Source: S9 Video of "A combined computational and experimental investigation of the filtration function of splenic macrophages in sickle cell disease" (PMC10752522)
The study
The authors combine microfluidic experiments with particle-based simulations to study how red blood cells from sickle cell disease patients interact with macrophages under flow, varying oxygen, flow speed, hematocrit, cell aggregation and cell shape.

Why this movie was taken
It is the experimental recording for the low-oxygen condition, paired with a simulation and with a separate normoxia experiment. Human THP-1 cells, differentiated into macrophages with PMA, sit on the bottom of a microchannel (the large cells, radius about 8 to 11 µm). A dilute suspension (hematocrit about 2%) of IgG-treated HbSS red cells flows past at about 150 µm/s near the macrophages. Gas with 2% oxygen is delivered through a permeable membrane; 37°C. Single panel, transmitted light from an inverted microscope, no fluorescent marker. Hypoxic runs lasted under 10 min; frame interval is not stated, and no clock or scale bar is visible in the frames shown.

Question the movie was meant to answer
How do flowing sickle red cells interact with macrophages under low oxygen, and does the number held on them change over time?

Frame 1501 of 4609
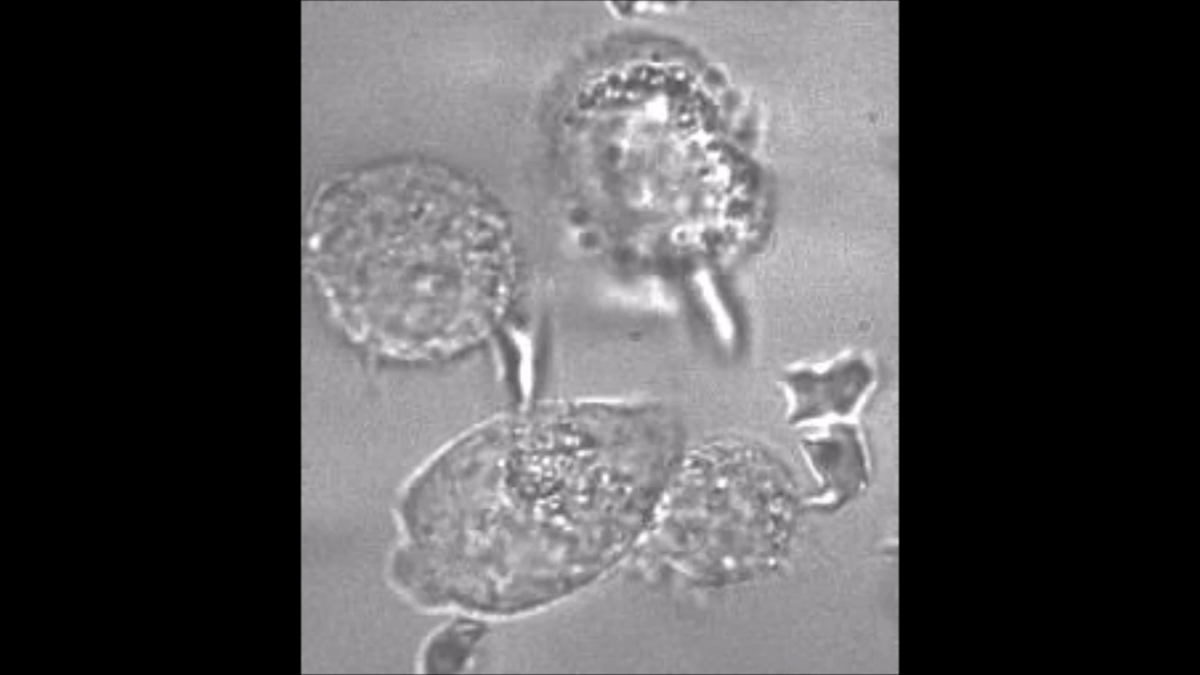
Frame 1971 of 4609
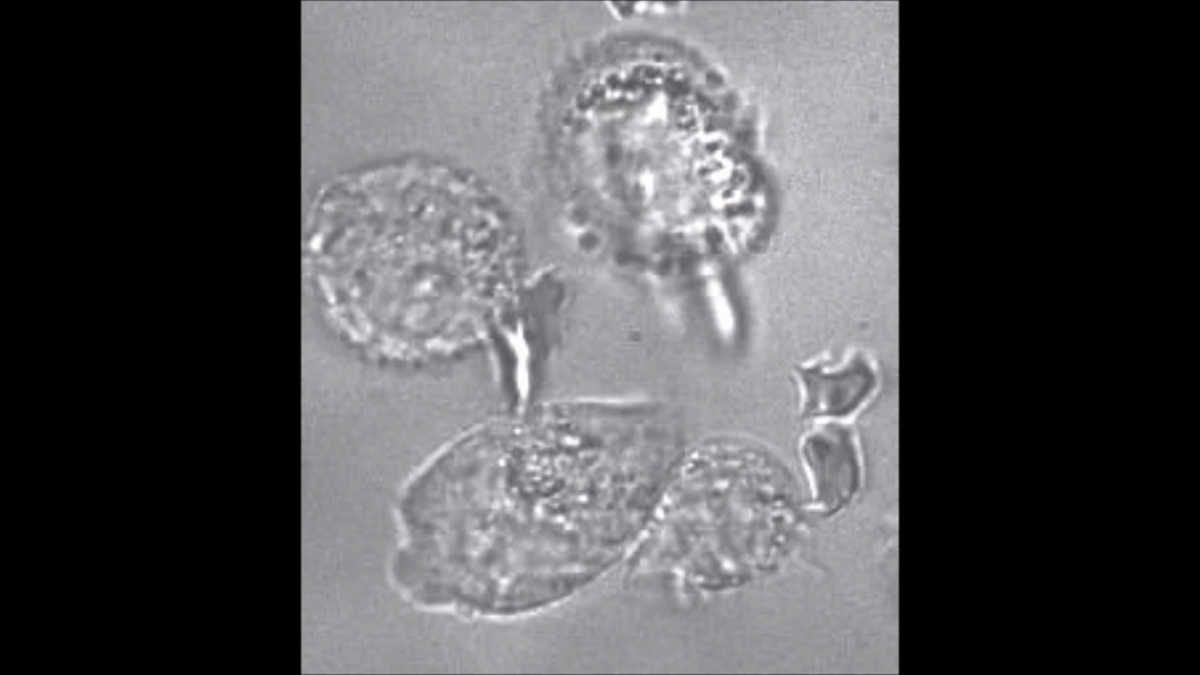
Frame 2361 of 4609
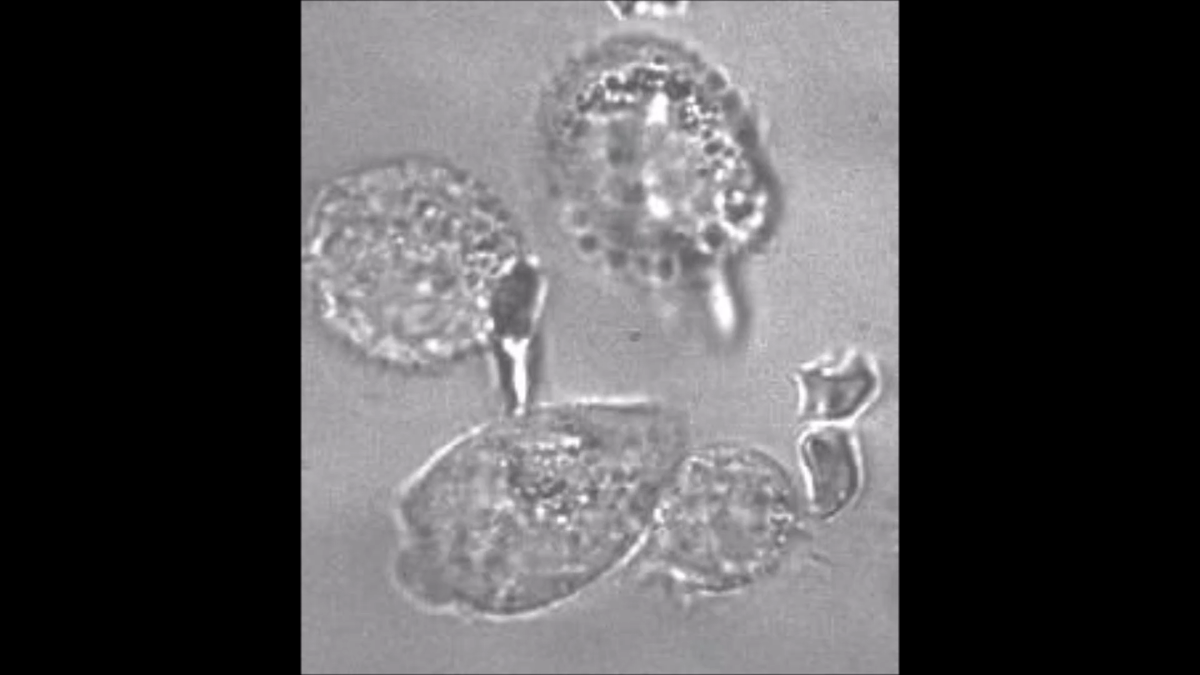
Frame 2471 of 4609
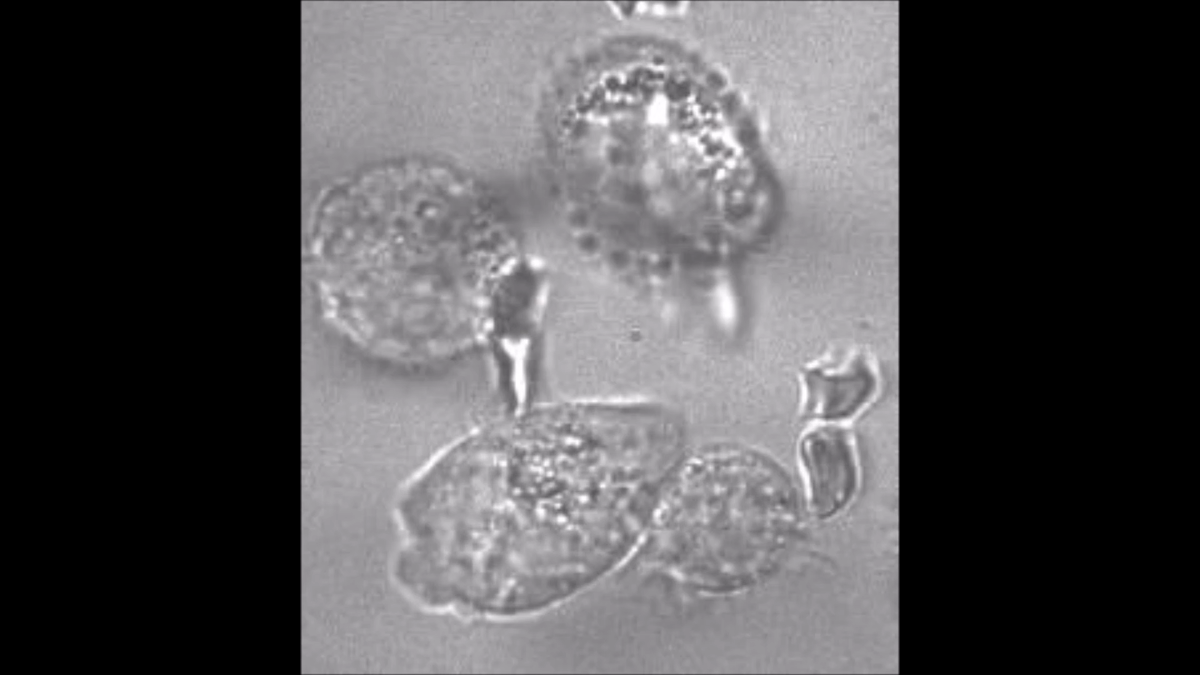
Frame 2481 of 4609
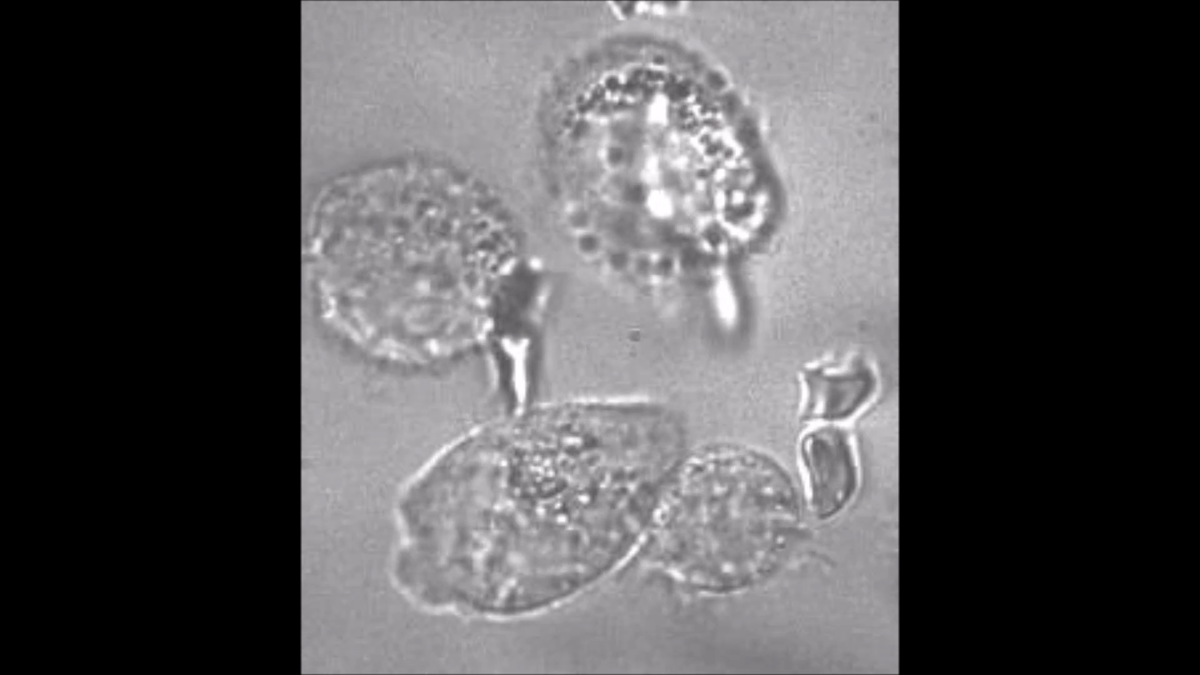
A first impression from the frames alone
The rod may be half engulfed and then stalled, forming two bright lobes on either side of the macrophage edge. Seen: the exposed bright rod shortens from a long thin bar (about 1183-1578) to a short thick one (about 2831 onward), then hardly changes. At 3461-3549 a streak just inside the margin lies in line with it. A compact bright patch stays at that site through 3812-4601, separated from the outer lobe by a dark constriction at the cell edge. Knowledge: stiff or elongated targets can stall phagocytosis. Inference: the pattern of shortening, then a plateau with paired lobes across a dark waist, fits a phagocytic cup that closed partway along a stiff sickled cell and stopped. Tilting, focus change or an unrelated granule remain possible, and the thickening favours tilt.

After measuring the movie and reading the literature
Shrinking rod-shaped red cell probably tilts
One rod-shaped sickled red cell held by a macrophage looks shorter and fatter over the recording, but tilting out of the image plane explains this at least as well as being half swallowed, and the recording is too short to call it stalled.

Two deciding tests cannot be run here: a z-stack or outside-only label to show enclosed membrane, and a longer recording to show a stall. Everything below rests on one rod, one macrophage and one focus excursion.

A sickled red cell was caught around frames 697-713 by the vesicle-rich macrophage and held by one end. Its bright image then shortens from 92-94 px to 48 px by about frame 2800 and 38 px at the end, while its width rises from 16 to 24 px. A second held rod in the same movie did not shorten, so this is not a field-wide effect. The claimed plateau is only a slowing: half-maximum length still falls from 44 to 33 px after frame 2800.

The streak inside the margin at 3461-3549 appears when the focus moves: cells on the glass blur while the rod sharpens. In that plane a 34-43 px streak and a 46-50 px lobe face each other across a dark waist and together span 93-101 px, near the original 90-95 px. This is the best evidence for a rod passing into, over or under the cell edge. Against one straight rod, the parts are bent by about 14-24 degrees and later rotate unequally. Bright material was at the site before capture, and the patch was faintest, 46-52 px, just after most of the shortening.

Tilt fits the widening, the swinging angle, the early contrast switch and the tip losing sharpness relative to the base. During refocusing the inner streak sharpens first, then the base, then the tip, as an inclined object would (noisy). That order also fits a rod continuing past the edge. The late width profile, widest in the middle, is not what simple tilt predicts.

Figure 3A continues past the movie. Panel t3 shows a long bright rod near the same site, about the original length; same cell or new cell is not resolved.

'Stalled' is the weakest claim. The published count covers about 130 s, whereas sickled cells took 5.2 +/- 2.4 min to be internalised in PMC9963977, the nearest paper opened. The source paper counts adhesion only. None of four other movies shows paired lobes on sampled frames.

Verdict: shortening is seen in 1 of 2 held rods; tilt is inferred (about 55%); partial entry in progress is possible (about 30%); a stall is unsupported. Probabilities are judgement.

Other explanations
A. Partial entry still in progress, possibly together with tilt (about 30%). For: span 93-101 vs 90-95 px; margin waist; inner-to-tip order of sharpening; IgG-treated targets; sickled cells known to be taken up whole under hypoxia. Against: bend of about 14-24 deg; unequal rotation; bright material at the site before capture; patch at its minimum when about half the length was already lost; long rod in t3. Curvature or edge refraction could explain the bend (inference).
B. Partial engulfment that stalled, as claimed (under 5%). Against: no true plateau; the published count spans about 130 s while mean full internalisation of sickled cells was 5.2 +/- 2.4 min, n=26. The movie's own frame interval is not stated, so its duration is not independently known.
C. Rod lying over or under the cell edge (about 10%). Shares A's optical evidence; not separable in transmitted light.
D. Focus drift alone (under 3%): the one focus excursion left lobe length at 41-44 px, and a second held rod did not shorten.
E. Two cells: another object touches the site at about 953-1121 and leaves a faint ghost beside the rod. A contribution to the inner patch is not excluded.

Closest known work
PMC9963977 (opened; overlapping group, THP-1 macrophages and sickle cells under hypoxia). Same: adhered sickled cells begin to be engulfed after about a minute, skip pricking and are 'wolfed down' in 5.2 +/- 2.4 min (n=26) vs 20.9-24.4 min for non-sickled cells and normoxic cells; 46% of internalised deoxygenated cells keep their sickled shape; some oxygenated cells were not fully internalised after 50 min. Differs: in the passages read no half-engulfed rod with a margin waist is described, and the sickled class is faster, not stalled. Left as new: only the two-lobed appearance of one rod, whose cause is unproven.
Abstract only, not opened: PMC8585483 (target constriction during phagocytosis of antibody-opsonised targets); PMC12998087 (macrophages bend long fibres to avoid frustrated phagocytosis); PMC11025115 (vesicle wrapping of rods); PMC2991294 (zipper model, particle shape). Sosale et al. 2015 appears only as a cited reference; a search did not return it.

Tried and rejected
Dust speck as a focus gauge: unaffected by the 3450-3580 refocus, so replaced by the substrate red-cell pair. Co-jitter of patch and lobe as a rigid-body test: few frames, and some control landmarks correlated as strongly, so uninformative. Passing-cell collision at 4177-4201 as a lever test: the passing cell overlaps the lobe, no conclusion. Fixed-box patch area: the margin moves through it, so repeated with a box riding on the lobe base, same fall and rise. Simple two-cone tilt prediction (tip wider than base): not met; mid-lobe is widest late, and base and tip have similar width (16 px), which counts against a simple reading of width as tilt. Duplicate check: minimum frame difference 4.9, no exact repeats among kept frames. Kymograph: bright band near the patch position from 1129 on, but the axis crosses different structures as it turns.

